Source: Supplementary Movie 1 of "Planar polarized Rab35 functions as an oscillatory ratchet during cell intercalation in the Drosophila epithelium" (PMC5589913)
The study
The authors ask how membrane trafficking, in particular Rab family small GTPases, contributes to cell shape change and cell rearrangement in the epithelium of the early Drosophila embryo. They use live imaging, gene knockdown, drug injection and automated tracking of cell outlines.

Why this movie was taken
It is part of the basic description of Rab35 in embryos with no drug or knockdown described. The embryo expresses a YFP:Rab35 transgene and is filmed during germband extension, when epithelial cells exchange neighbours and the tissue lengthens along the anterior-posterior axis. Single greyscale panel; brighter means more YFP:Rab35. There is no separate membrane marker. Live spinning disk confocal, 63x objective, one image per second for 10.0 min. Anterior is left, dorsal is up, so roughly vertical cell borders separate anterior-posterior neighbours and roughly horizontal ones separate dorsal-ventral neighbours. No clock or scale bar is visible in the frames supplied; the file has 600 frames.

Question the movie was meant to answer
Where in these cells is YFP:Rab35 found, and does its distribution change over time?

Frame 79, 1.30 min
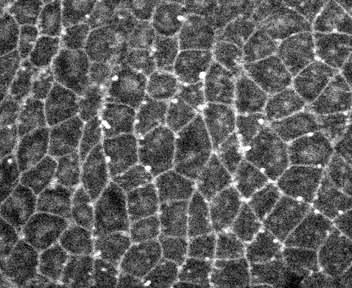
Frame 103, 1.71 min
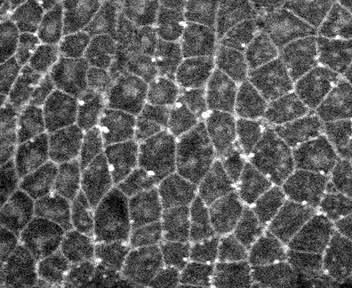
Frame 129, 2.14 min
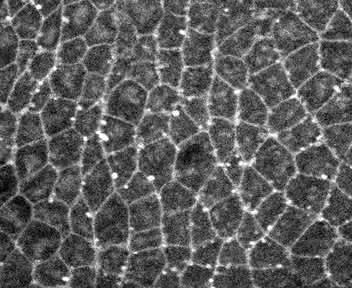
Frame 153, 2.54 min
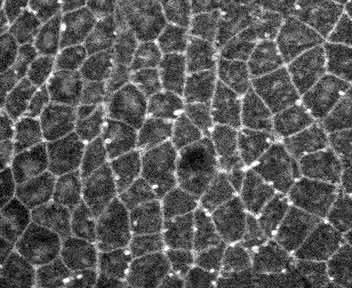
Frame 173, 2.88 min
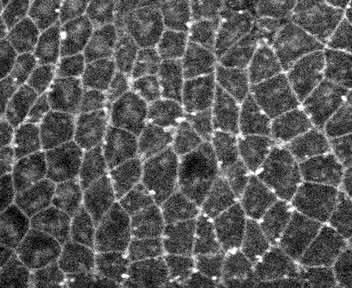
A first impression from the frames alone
One Rab35 compartment persists through a whole neighbour exchange and lies along the new contact. Seen in frames: a projecting cluster sits on anterior-posterior contacts as they collapse (about 1.1 to 1.9 min). It stretches along the new dorsal-ventral contact (1.99 to 2.56 min), becomes lobed and is gone by 4.65 min. Most compartments seen elsewhere last seconds to a minute. Inference: membrane gathered from the old contact might be kept and used for the new one, so Rab35 could act in outgrowth as well as shortening. It could also be leftover surface membrane that happens to be carried onto the new contact.

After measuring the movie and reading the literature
Membrane cluster outlasts one cell neighbour swap
At one junction in a fly embryo, a bright Rab35 cluster that gathered where two cells lose contact stayed through the whole neighbour swap and ended mainly on an older border beside the new contact; the movie cannot tell whether its membrane helped build that contact.

When cells exchange neighbours in the extending germband, an anterior-posterior contact shrinks to a point and a new contact opens across it. Rab35 marks infoldings on the shrinking contact. The first reader saw one cluster survive an exchange and lie along the new contact, and suggested its membrane is reused.

The decisive tests cannot be run here: no photoconversion, membrane marker or perturbation exists for this junction. Frequency also counts against a general claim. Among five readable exchanges, signal stays bright throughout in two, both selected for persistence; in three found by contact changes it does so in none. The other movies cannot test it.

At the focal junction persistence is real. Signal stays well above cortex from frame 1 until about 270, without splices, though two spots at frame 25 and a saturated core mean one continuous object is inferred. The old contact disappears by frame 97. The new one grows from 5-7 px at 165-177 to 12-14 px at 265-285 by three measures.

The position is only partly as described. At frames 113-173 a bar covers the four-way point but overshoots it, with 15-46% of its excess signal on the new contact in sampled frames. Its anterior part then fades, and the remaining lobe lies mainly (51-79%) on the older border between the dorsal and posterior cells, with 14-38% still assigned to the new contact. 'Most last seconds to a minute' is wrong: published means are 104-135 s, and a supplementary figure shows one still ending at 223-260 s.

Does the cluster feed the contact? The data do not decide. Blob area falls from 90 to 17.5 px as the contact lengthens, and the new contact is brighter than cortex until about frame 260, both as reuse predicts. Yet much of the early loss comes before the contact grows, and one other contact opens after its compartment has gone. A second junction repeats the parked compartment, but its opening contact is itself bright.

Slow termination is the simplest account: compartments made during shortening sometimes outlast the contact. The paper shows compartments near vertices, but in the parts I read follows none through an exchange. What is new is one well-followed case and one selected repeat in a single embryo, of interest mainly as a reason to count vertices with a membrane marker.

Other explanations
1. Reuse of old-contact membrane in the new contact: about 0.15. For: the overlap, the opposite trends of blob area and contact length, raised signal on the new contact. Against: most early area loss precedes growth; peak brightness rises at 210-265 (but saturated); one contact opened without a compartment. Not excluded.
2. Relay of separate compartments at one place: about 0.2. For: two spots at frame 25, composite bar, saturation could hide turnover; another junction shows signal dim at frame 136 and back at 156. Against: no dim gap at the focal junction.
3. A vertex-stabilising role: about 0.03. No perturbation; 0 of 3 unselected exchanges keep a compartment.
4. Artefact of drift, focus or encoding: about 0.02. Bleaching was normalised.

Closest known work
Nearest: PMC5589913 (source, opened). Same: Rab35 compartments on shrinking contacts, lasting minutes. Left as new: following one signal through a four-way stage to an older border beside the new contact, at one junction plus one selected repeat.
PMC6037471 (opened, passages): asks whether Rab35-dependent endocytosis acts at vertices; shows no Rab35 in the passages read.
PMC4775222 (opened, passages): pulsed growth of new contacts; membrane remodelling only as speculation.
PMC11756375 (opened; no match for Rab35).
PMC10445802 (abstract only): Rab35/Rab39 recycling in furrow ingression.

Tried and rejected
Whole-field exchange detection: first segmentation oversegmented, second overmerged; 43 candidates, mostly errors. Seven sites were viewed: three readable exchanges, one unclear rosette, one not an exchange, two not readable as exchanges. Lifetime ranking: fragmented tracks. Brightness as membrane mass: saturated. One registration run failed and was redone.
Withdrawn from my first version: that the steady blob at 210-265 speaks clearly against reuse, and that the new contact is nearly at cortex level while growing. Measured again, blob area falls as the contact grows, and the contact is brighter than cortex until about frame 260. In the second junction the opening contact is also bright, around frame 160.

